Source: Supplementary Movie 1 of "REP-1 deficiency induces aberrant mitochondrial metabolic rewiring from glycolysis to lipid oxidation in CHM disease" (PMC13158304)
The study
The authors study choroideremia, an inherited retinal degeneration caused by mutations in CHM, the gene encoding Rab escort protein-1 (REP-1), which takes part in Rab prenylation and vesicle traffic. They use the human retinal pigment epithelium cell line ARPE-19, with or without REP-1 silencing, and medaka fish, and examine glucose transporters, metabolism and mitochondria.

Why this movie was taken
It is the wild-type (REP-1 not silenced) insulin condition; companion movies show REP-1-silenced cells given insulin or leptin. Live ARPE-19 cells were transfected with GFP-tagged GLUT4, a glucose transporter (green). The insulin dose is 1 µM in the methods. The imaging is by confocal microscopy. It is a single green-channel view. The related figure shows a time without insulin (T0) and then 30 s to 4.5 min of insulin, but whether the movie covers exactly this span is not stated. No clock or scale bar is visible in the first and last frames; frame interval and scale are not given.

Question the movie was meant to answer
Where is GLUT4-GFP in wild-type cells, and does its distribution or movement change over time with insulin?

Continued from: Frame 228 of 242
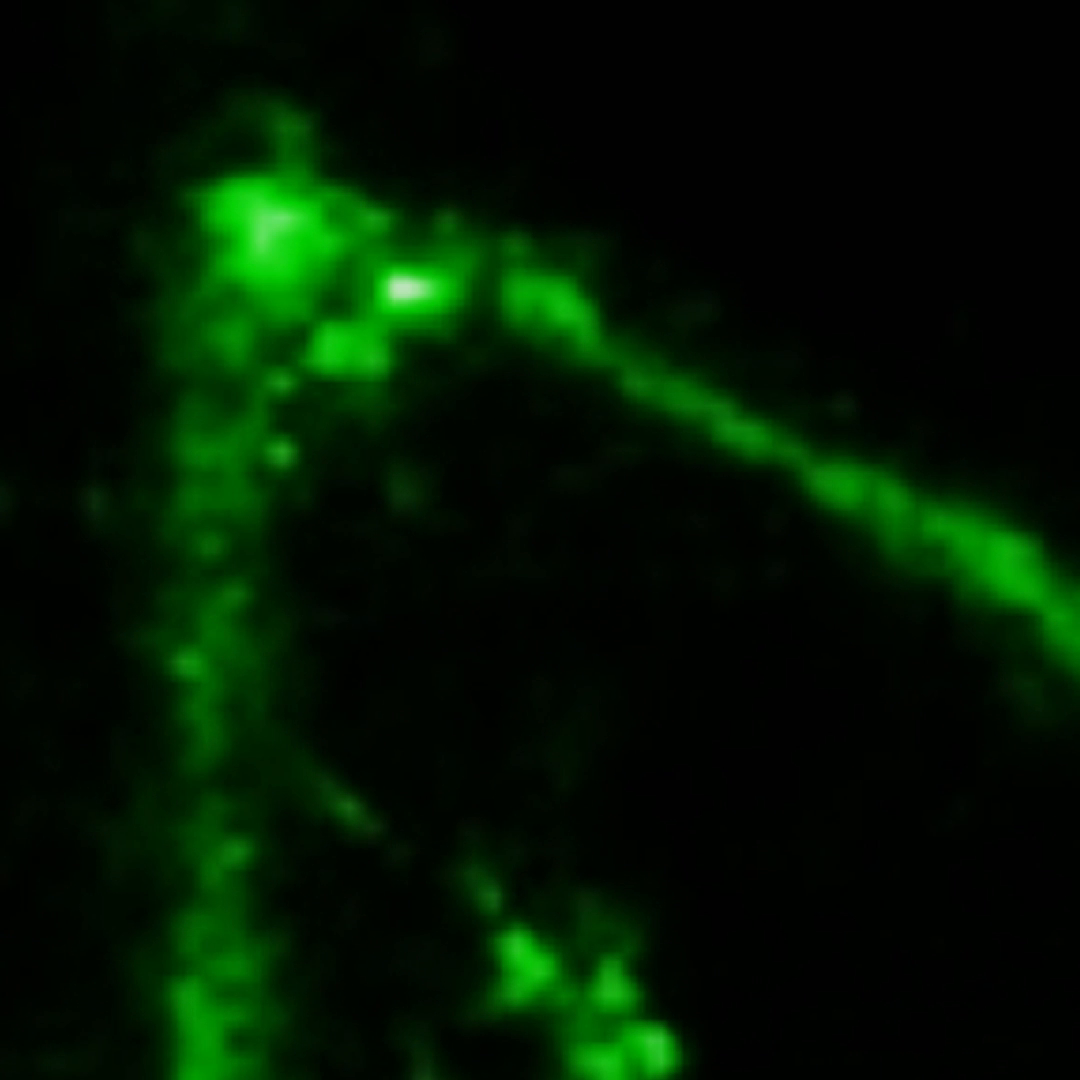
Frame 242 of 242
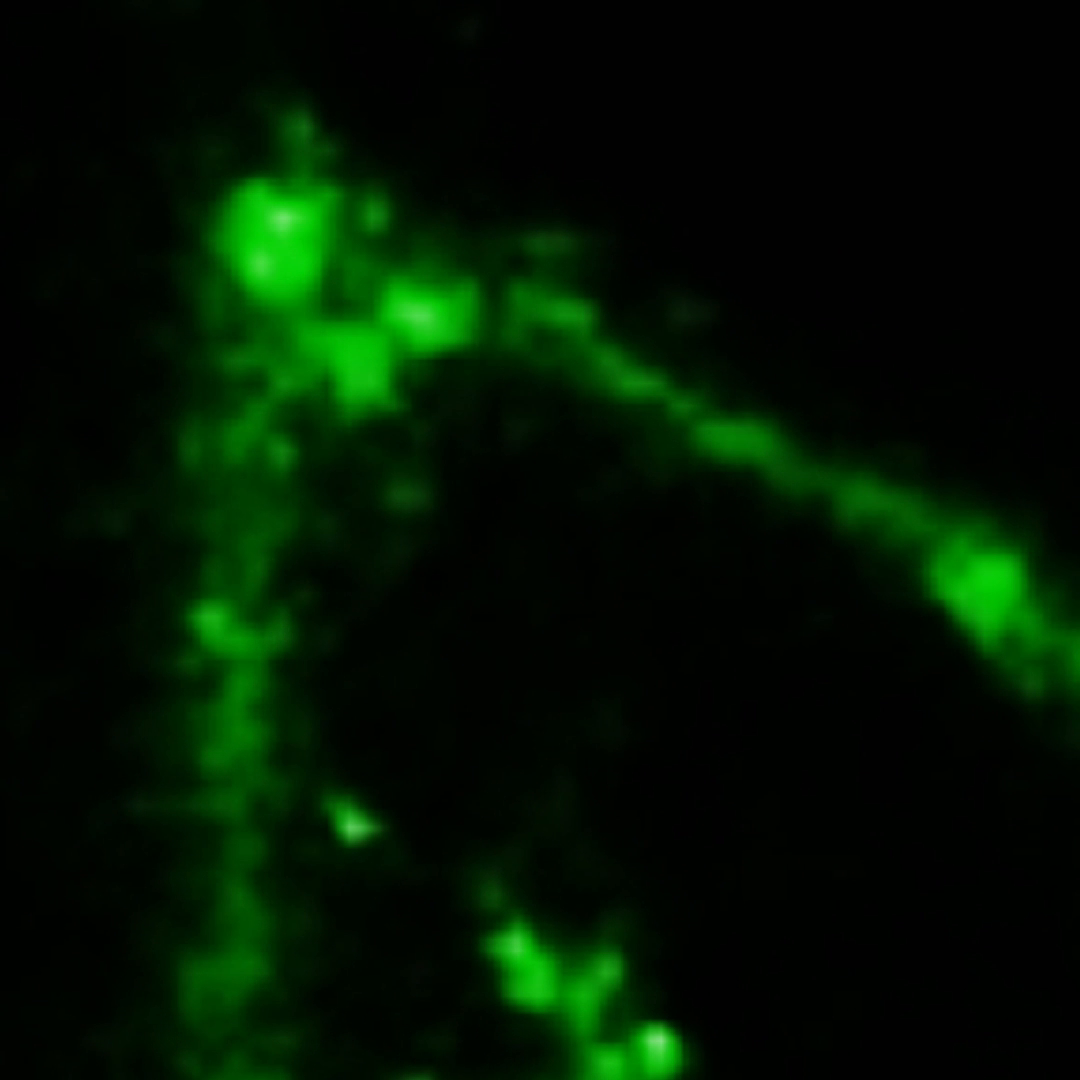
The large GLUT4-GFP compartment now engages the inner cluster rather than visibly emptying into the surface. It settles slightly inward, the two join into a two-lobed body, and this contact lasts to the end while both lobes stay distinct. Tethering or partial homotypic endosome fusion would do this, though overlap could too. The large lobe loses its intense peak, which could mean transporter spreading into its partner, the nearby membrane, or out of focus. A faint bridge to the free edge appears and is lost, so docking is not secured.

The stationary bead remains, faint and separate, and shifts slightly in the direction the contact border moves. That border ends farther inside its original line than ever, with its lowest part dimmer than at the start. The strand beside it condenses into a bright bead, as a retracting tubule might, and the store persists. Along the far free edge, transporter forms a ring-like patch, then a compact one, while its overall signal falls and the middle stays thin. This REP-1-competent cell thus shows active GLUT4 traffic and membrane remodelling, and both borders brightened for a time, but the gain was shared by the store and mostly lost, so insulin-driven translocation is not demonstrated.

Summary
GLUT4-GFP marks the membranes that carry this glucose transporter, and in this REP-1-competent cell it occupies surface borders and mobile internal compartments from frame 1. In other cells, insulin signals through Akt and AS160/TBC1D4 to release Rab-driven vesicle delivery, while endocytosis retrieves the carrier.

One compartment, probably an endosome, moves toward the corner by frame 47 and meets a small stationary GLUT4 bead that was already there, faintly, from the start. The group appears to divide and regroup (frames 57–70), and the compartment stays parked against the bead, linked by a changing tail (frames 86–108). It separates by frame 116 and appears to leave from frame 138, although the long steps around frames 138–146 make its identity an inference. It then moves back and forth, reaches the corner membrane at frame 228 and forms lasting contact with an inner cluster by frame 242, without proven fusion. Other carriers alternate between strands and beads, and the large store loosens into lobes but persists.

Signal along both borders rises by roughly half to nearly double by about frames 108–116, then mostly falls back, while from about frame 121 the cell outline shifts inward and the haze beyond it fades. The movie contains 57 distinct images, each usually held for several frames; their interval is unknown, so no speeds or clock times can be given.

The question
The movie answers this partly. Location is clear: GLUT4-GFP lies along both borders and in internal puncta, strands and stores throughout (frames 1–242). Movement is also clear: one compartment travels, reverses and reaches the corner (frames 47, 138–155, 185 and 228–242). The insulin effect is not shown. Both borders do brighten up to about frames 108–116, and the far free edge stays brighter until about frame 220. However, the internal store and the signal beyond the contact border brighten in parallel, the store does not empty, and most of the gain is lost by the end. Delivery is therefore possible, but a change in focus, detection or cell height fits equally well. In the REP-1-silenced insulin companion, overall signal climbs only about a fifth, but that is a different cell at unknown settings. The time of insulin addition is unmarked, one optical plane cannot separate fusion from focus, and there is no untreated control. ARPE-19 cells also release insulin themselves (PMC13287518), so even the first image may not be a true basal state. In fat and HeLa cells, surface gain has half-times of about 5–17 min (PMC7060922), so a recording of a few minutes might catch only its beginning.

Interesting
First, the stationary bead holds its place, when it can be resolved, from before the compartment arrives until about frame 224. So it is probably a tethered GLUT4 vesicle that a travelling endosome docked against and left, rather than a piece shed by it. In other cells, insulin triggers fusion of static GLUT4 vesicles with travelling endosomes (PMC9010770), and this could be an attempt at it. I am fairly confident the site predates the compartment, but not that it is one continuous object, because it is hidden while the two overlap. Dual-colour volumetric imaging with a transferrin-receptor or Rab marker would test it.

Second, the contact border moves inward by about a twentieth of the view between frames 121 and 185, and further after frame 225. The signal beyond the corner is mostly gone by frame 155. The steadiness of the bead and inner cluster argues against simple drift, so the border is either retracting from its neighbour or being cut at a different height as focus changes. I am confident of the shift but not its cause. Membrane and actin dyes, a labelled neighbour, a focus lock and a vehicle control would test it.

Third, the roaming compartment and inner cluster stay joined yet two-lobed at frame 242, perhaps tethered endosomes exchanging GLUT4 before sorting. Confidence is low, since overlap is possible. Photoactivating one lobe would reveal exchange, and a pH-sensitive GLUT4 reporter with TIRF near the coverslip would test surface fusion.

